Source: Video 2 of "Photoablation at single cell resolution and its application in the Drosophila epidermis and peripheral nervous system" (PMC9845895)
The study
The authors describe a method that uses a near-infrared femtosecond pulsed laser to target individual cells in the epidermis and sensory bristles of living Drosophila pupae, then follow the tissue by confocal microscopy.

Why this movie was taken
It is the follow-up recording after one epidermal cell was targeted at 40 hours after puparium formation. The laser (780 nm, 70% power, one iteration) was aimed at the centre of the nucleus in a circular region about 1.7 µm wide. Epidermal nuclei are labelled by the Diap1-GFP reporter, shown in grey; cell outlines are not labelled. Coloured dots were added by the authors: red marks the targeted cell, blue its left neighbour and green its right neighbour. Single panel. Frames are 5 min apart, and the printed clock runs from 0 to 150 min. Scale bar 5 µm.

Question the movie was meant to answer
What happens to the targeted cell and to the cells around it in the hours after laser exposure?

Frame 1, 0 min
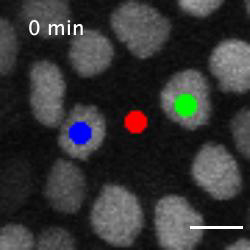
This is the pupal epidermis of Drosophila, a single-layered sheet whose cells adhere through junctions and share tension through their cortical actomyosin. In other epithelia, a dying cell is squeezed out while its neighbours contract and extend around it, so the barrier stays sealed. The Diap1-GFP reporter reads out transcription of a caspase inhibitor gene that Yorkie, the Hippo pathway effector, activates; here it serves mainly to mark nuclei. The experiment asks whether injuring one nucleus kills only that cell, and how the sheet then handles the loss.

At the start of the recording, the targeted cell has no detectable nuclear GFP: its marked position is as dark as the unlabelled space around it. Its two marked neighbours keep compact, GFP-filled nuclei about 10 µm apart, one on either side, so the visible loss is confined to one cell. Brightness varies among the surrounding nuclei, probably through differences in reporter level or depth.

The dark nucleus does not yet prove death. The laser may have bleached the GFP in a living cell, or ruptured the nucleus and let the protein disperse. Returning fluorescence would favour survival, whereas neighbouring nuclei converging on the gap would suggest that the cell is being removed.

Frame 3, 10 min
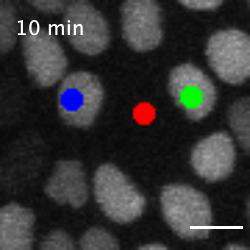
The targeted cell has not recovered nuclear GFP, and its neighbours have not begun to close in. The two marked nuclei remain about 10 µm apart and still hold their GFP, so there is no sign of damage spreading to them. Ten minutes is probably too short to make and mature much new GFP, so continued darkness still cannot separate death from bleaching.

The surrounding nuclei are mobile, however. Most shift the same way, at least partly through drift of the tissue or specimen, but not equally: the left neighbour's nucleus moves about 3 µm, while the dim nucleus beside it barely moves, and a gap opens between them. The left neighbour's nucleus also bulges toward the target at 5 min, then rounds up again. Nuclei probably are being pushed by cytoskeletal forces inside their cells, or by local cell rearrangement. Without cell outlines these cannot be distinguished, and neither motion is directed at the gap.

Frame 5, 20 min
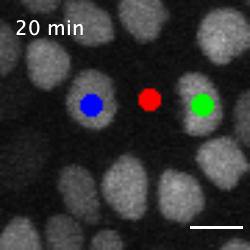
The targeted cell still shows no nuclear GFP at 20 min, and the sheet is not closing around it. Its marked neighbours keep their GFP and stay about 10 µm apart, so death and bleaching remain unresolved.

The nuclei now move in different directions, so drift alone cannot explain this motion. The right neighbour's nucleus and the one diagonally behind it separate by about 2 µm, mostly between 15 and 20 min. Two nuclei on one flank of the target come 1–2 µm nearer the line between the marked neighbours, while two on the opposite flank recede by about 1 µm, so this is not convergence from all sides.

The right neighbour's nucleus becomes indented facing the target, but other nuclei were briefly notched at 10 or 15 min and then smoothed out. Nuclei here are probably soft and deformed by cytoskeletal forces within their own cells, so the dent alone is not evidence of pressure from a dying cell.

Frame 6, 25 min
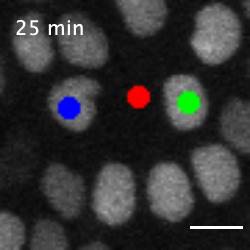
The targeted cell remains without nuclear GFP at 25 min, and the surrounding nuclei still do not converge on it. Its marked neighbours keep their GFP and stay about 10 µm apart. One unmarked nucleus on the left neighbour's flank comes nearly 2 µm closer to the target, but the nucleus beside it moves the opposite way, so the two go from lying diagonally to lying side by side. Others hold their distance or recede slightly. This looks like nuclei being repositioned within their cells, or cells rearranging locally, rather than a coordinated closure.

The right neighbour's nucleus has smoothed out the dent it showed at 20 min, while the left neighbour's nucleus now has a notch on its target-facing side. Such quick recovery supports the view that these nuclei are soft and transiently deformed, probably by cytoskeletal forces, so the new notch is weak evidence of anything coming from the targeted cell. Death and bleaching remain unresolved.

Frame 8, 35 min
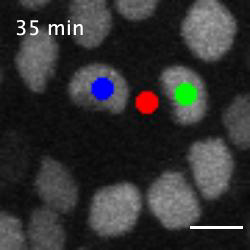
The left neighbour's nucleus now moves toward the targeted cell, which still has no detectable nuclear GFP. This is the first clear narrowing between the marked nuclei: their separation falls from about 10 to 8 µm, mostly between 30 and 35 min, and the dark space between their facing edges roughly halves. The left nucleus does most of the travelling, while several nuclei beyond the right neighbour barely move, so drift does not explain the approach.

The neighbour may be extending into space given up by a shrinking target, carrying its nucleus along, but its nucleus could equally be moving inside an unchanged cell. Three nuclei along one flank end 1.5–3 µm farther from the marked pair, partly because the pair itself shifts away from them, so the sheet is not closing evenly from all sides.

The left nucleus loses its notch and is round by 30 min, then lengthens toward the target; the right one narrows sharply at 30 min and partly recovers. Both keep their GFP, which fits soft, intact nuclei under changing cytoskeletal forces. Persistence of the approach would strengthen the case for removal.

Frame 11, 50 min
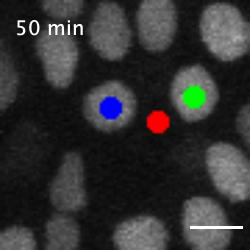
The left neighbour's advance toward the targeted cell has largely held but not progressed, so the sheet is keeping part of its earlier shift without closing further. The marked nuclei separate slightly, to 8.5–9 µm, at 40 and 45 min, then lie about 8 µm apart again at 50 min. This persistence modestly favours a shrinking target with neighbours moving into its space, but a repositioned nucleus inside an unchanged cell would look the same.

The response is also lopsided, and on one flank the sheet is opening. Of the nuclei bordering the wide dark area, one falls more than 3 µm farther from the marked pair and the next about 1 µm, mostly by 40 min, so the area ringed by nuclei on that side grows by about a fifth. Nuclei on the opposite flank come up to 1 µm closer. This probably reflects local rearrangement more than a contracting ring.

The left nucleus is notched at 40 min and round afterwards; the right one narrows to a wedge at 45 min and recovers. Both keep their GFP. The target shows no recovering nucleus after 50 min, which makes simple bleaching somewhat less likely, though slow GFP synthesis could still explain it.

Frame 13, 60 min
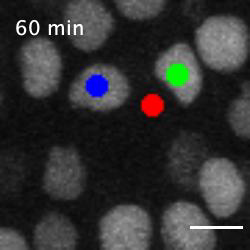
The sheet keeps the shortened spacing around the targeted cell but does not close further: the marked neighbours' nuclei stay about 8 µm apart, and the target has no detectable nuclear GFP after an hour. Their facing edges come slightly closer at 60 min, partly because the nuclei change shape, so this is at most a slight new approach. On the wide dark flank the three bright bordering nuclei fall back another 1.5–2.5 µm from the pair, the widest spread so far.

The right neighbour's nucleus is indented on its target-facing side at 55 min and tapered there at 60 min. This could reflect local pressure or cytoskeletal pulling, but similar shapes have reversed before. Both neighbours retain GFP.

Beside the target, a dim nucleus that was barely detectable at 50 min becomes clearer, as the brighter nucleus next to it moves 3–4 µm away from the right neighbour. It has probably moved into the focal plane, or the plane has shifted. Recovery of the target's own nucleus is less likely, since it lies about 6 µm from the mark. The wide dark area therefore need not be empty of cells, and nuclei receding from it are weak evidence about closure.

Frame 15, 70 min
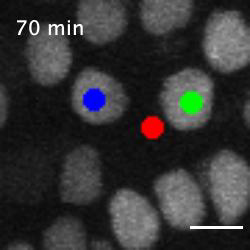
The epidermis now draws together sharply on the flank that had been the widest dark area, while spacing across the targeted cell eases slightly. One bright nucleus there comes more than 5 µm closer to the marked pair in 10 min and two others come 2–2.5 µm closer, so the area ringed by nuclei on that side shrinks by more than a quarter. The pair itself shifts toward them, and nuclei on the opposite flank are left 1–1.5 µm farther behind. Because distances change between nuclei, this is more than drift, but it is closure from one side, not a uniformly contracting ring.

The authors' target mark, almost on the line between the neighbours at the start, now lies nearly 3 µm off it on the closing side, so these nuclei are closing on the marked position. Neighbours could be filling space given up by a shrinking target, or cells and nuclei could simply be rearranging; the mark's placement is the authors' estimate.

The right neighbour's nucleus loses its taper and becomes round, so the earlier deformation was reversible. Both marked nuclei retain GFP, and their separation rises from about 7.7 to 8.5 µm. The dim nucleus fades to a trace, probably leaving the focal plane. The target still shows no nuclear GFP, favouring lasting nuclear damage but not proving death.

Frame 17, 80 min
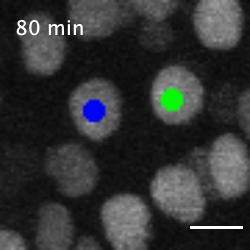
The marked neighbours continue to shift toward the flank that was already closing, more by rearrangement than by an even ring closure. The left neighbour's nucleus comes about 1.5 µm closer to the dim nucleus on that flank, while nuclei on the opposite flank fall 1–2 µm farther behind. The marked pair draws back together, from about 8.5 to 7.7 µm, undoing its brief widening; their facing edges come closest at 75 min and then ease slightly.

The authors stop marking the target from 75 min. They may judge it lost from the sheet, and this comes just after nuclei closed on its marked position, but without cell outlines the frames do not show its departure. No nucleus has regained GFP in its former place.

A faint nucleus resolves on the trailing flank, and another sharpens between two bright nuclei on the closing flank. They probably enter focus; both lie over 5 µm from the last mark, so neither is clearly the target. The left nucleus loses its taper toward the target, and both neighbours keep their GFP, with no sign of spreading damage.

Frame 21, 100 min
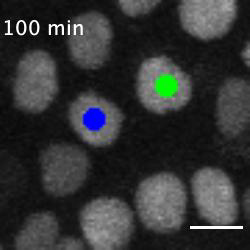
The marked neighbours approach each other again. Their nuclei go from about 8 µm apart to 6.5–7 µm by 85–95 min, then ease to just over 7 µm. They remain closer than the original 10 µm, which fits neighbours gradually occupying space given up by the target, though nuclear movement inside unchanged cells could still produce it.

The closing flank draws in further before it partly reopens. One bright nucleus there comes about 3 µm closer to the left neighbour by 90 min, then retreats by 100 min, while the bright nucleus beside it moves about 3 µm away from the right neighbour, mainly at 85–90 and 95–100 min. Those two go from diagonal to side by side, the line joining the marked pair turns, and a nucleus on the formerly trailing flank comes about 2 µm closer to the pair. The reopening cancels only the gain made since 80 min: the flank is still far narrower than at 60 min, so much of that one-sided closure has held while cells or nuclei rearrange within it.

The dim nucleus between the bright pair disappears by 95 min, probably by leaving focus. Both neighbours retain GFP, with no recovered target nucleus identifiable between them.

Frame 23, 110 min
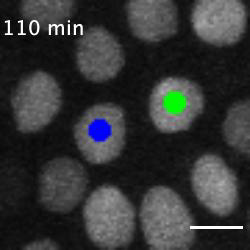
The flank that had reopened draws in again, while the marked neighbours relax slightly apart. Two bright nuclei on that flank each come 2–3 µm closer to the neighbour nearest them, mostly after 105 min, but the nucleus between them keeps its distance of about 10–11 µm from both neighbours. On the opposite flank the nearest nucleus stays about 7.5 µm from the left neighbour, so once more there is no contracting ring. Repeated approach and retreat on one flank fits nuclei moving back and forth within their cells, or local rearrangement, better than progressive purse-string closure.

The marked pair goes from just over 7 to about 7.7 µm apart by 105 min and then holds. That partly reverses the recent approach, but the net narrowing from 10 µm persists, still compatible with neighbours taking over the target's space.

Both neighbours change nuclear shape yet retain GFP, arguing against spreading damage. No target nucleus has reappeared between them.

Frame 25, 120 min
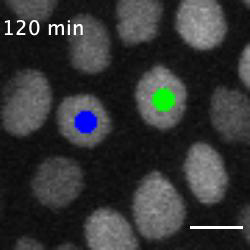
The epidermis around the former target is still shuffling locally, and the marked neighbours make no net approach: their nuclei stay about 7.7 µm apart. The left neighbour's nucleus bulges toward the right one at 115 min, narrowing the dark space between them, then becomes round by 120 min, so this was a reversible shape change.

On the flank that had drawn in, one bright nucleus now retreats steadily from the left neighbour, from about 8 to 11 µm. It cancels its earlier advance and again lies diagonally to the bright nucleus next to it. The other advancing nucleus stays about 8 µm from the right neighbour, so this is one nucleus reversing, not the whole flank relaxing. Back-and-forth motion within its cell is a likely cause, and it weakens any reading of that advance as wound closure.

The net narrowing from 10 µm endures, consistent with neighbours having taken over some of the target's space. Both retain GFP, and no target nucleus has reappeared between them.

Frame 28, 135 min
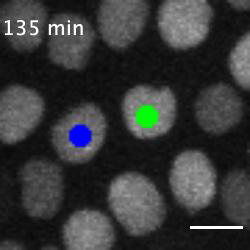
The marked neighbours draw together again, and both shift toward the flank that has repeatedly closed and reopened. Their nuclei go from about 7.6 to 7 µm apart by 125–130 min and then hold, close to the 6.5–7 µm reached before the last relaxation. This return strengthens the case that the neighbours have taken over some of the target's space, though nuclei moving inside unchanged cells could still produce it.

The bright nucleus on that flank that had stayed 10–11 µm away now comes about 2 µm closer to both neighbours, almost entirely between 125 and 130 min. Nuclei on the opposite flank are left 1–1.5 µm farther behind, so this is again a one-sided shift rather than an even ring closure.

The right nucleus gains a notch at 135 min on the side facing away from the closing flank, unlikely to reflect pressure from the target and more likely another cytoskeletal deformation. Both neighbours keep their GFP, and no target nucleus reappears between them.

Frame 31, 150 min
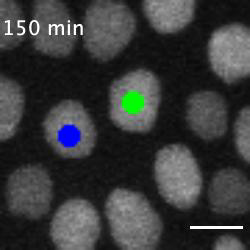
The marked neighbours end the recording still drawn together, while the flank that had closed in opens again. Their nuclei separate to about 7.4 µm at 140 min as the right one swings away, then return to 6.5–7 µm by 145 min and hold. That is ordinary spacing for adjacent nuclei in this field, so the pair now sits like direct neighbours, with no room left for a nucleus between them. The bright nucleus on that flank advances to about 6.5 µm from the left neighbour at 140 min, then retreats past 10 µm, cancelling its own earlier inward shift. On the opposite flank, one nucleus comes about 1.5 µm closer to the right neighbour.

Such reversals probably reflect nuclei moving within their cells, or local rearrangement, rather than ring closure. The marked pair's narrowing is of similar size but has lasted nearly two hours, which favours neighbours occupying the target's space.

The right nucleus loses its notch, and both keep their GFP. With no identifiable target nucleus recovering by 150 min, lasting loss of one cell with its neighbours spared is the likeliest outcome, though the nuclear marker shows neither extrusion nor death directly.

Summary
The pupal epidermis is a cohesive sheet whose cells adhere and share cortical tension, so neighbours can in principle cover a lost cell. The targeted cell has no detectable nuclear GFP at 0 min and none recovers at its marked position. Its two marked neighbours keep steady, GFP-filled nuclei throughout, so visible loss is confined to one cell. Their nuclei stay about 10 µm apart until 30 min, reach about 8 µm by 35 min, mainly through the left one's advance, and fluctuate between about 6.5 and 8.7 µm afterwards, ending at 6.5–7 µm, ordinary spacing for adjacent nuclei here. One flank first opens, widest at 60 min, then closes sharply by 70–75 min on the side where the authors' target mark had come to lie; the mark disappears from 75 min. Individual nuclei there keep approaching and retreating, but the flank never regains its 60 min width. Nuclei also notch, taper and round up within 5–10 minutes. The sustained narrowing fits neighbours taking over the target's space; the reversible motion probably reflects nuclear movement within cells or local rearrangement.

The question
The movie answers partly. The targeted cell shows lasting loss of nuclear signal: its mark lies over darkness at 0, 25 and 70 min, and no nucleus identifiable as the target appears between its neighbours at 110 or 150 min. Those neighbours survive to the end of the recording with GFP-filled nuclei and come closer, from about 10 to 6.5–7 µm (compare 0, 35 and 150 min). Elimination with neighbours filling the space is the likeliest reading. Two companion movies help: in a side view of three nuclei, the middle one loses its GFP through its whole depth between 0 and 10 s while those flanking it persist, so a focus shift is unlikely; and in an epidermis with visible cell outlines, a cell beside a bristle disappears within about 20 min as its neighbours' outlines meet in a knot, though that file does not state whether it was targeted. In this movie, death, extrusion and closure are not shown directly, because there is no outline, death marker or pre-laser frame. Persistent bleaching is less likely but not excluded, and outcomes beyond 150 min remain unknown.

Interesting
First, nuclei deform and recover within 5–10 minutes, including some not marked as neighbours. They are probably soft and pushed by actomyosin or microtubules. I am confident of the deformation, not its cause. Imaging nuclei with labelled myosin and microtubules, in untargeted tissue and after inhibiting each, would test this.

Second, closure is uneven but leaves a net change: the left neighbour advances mostly between 30 and 35 min, one flank closes at 60–75 min, and the area enclosed by nine surrounding nuclei falls from about 187 µm² in the first 35 min to about 168 µm² from 85 min on, after a peak above 210 µm² at 60 min. That is nearly one cell's share at this nuclear spacing, but tissue-wide compaction could contribute, and some untargeted pairs also change by 2.5–3.5 µm. The lack of a smoothly shrinking ring does not argue against elimination: in caspase-dependent extrusion in the pupal notum, a supracellular myosin cable appears only in the last 10 min (PMC9233712). Confidence is low to moderate; labelled junctions and myosin, with untargeted controls, would distinguish these.

Third, no bright, shrunken or fragmented nucleus appears at the target, as is often seen in apoptosis elsewhere. Immediate rupture with necrosis is possible, but lost GFP could hide condensation. Confidence is low; a separate histone marker, a caspase sensor and a membrane-integrity dye would test it.

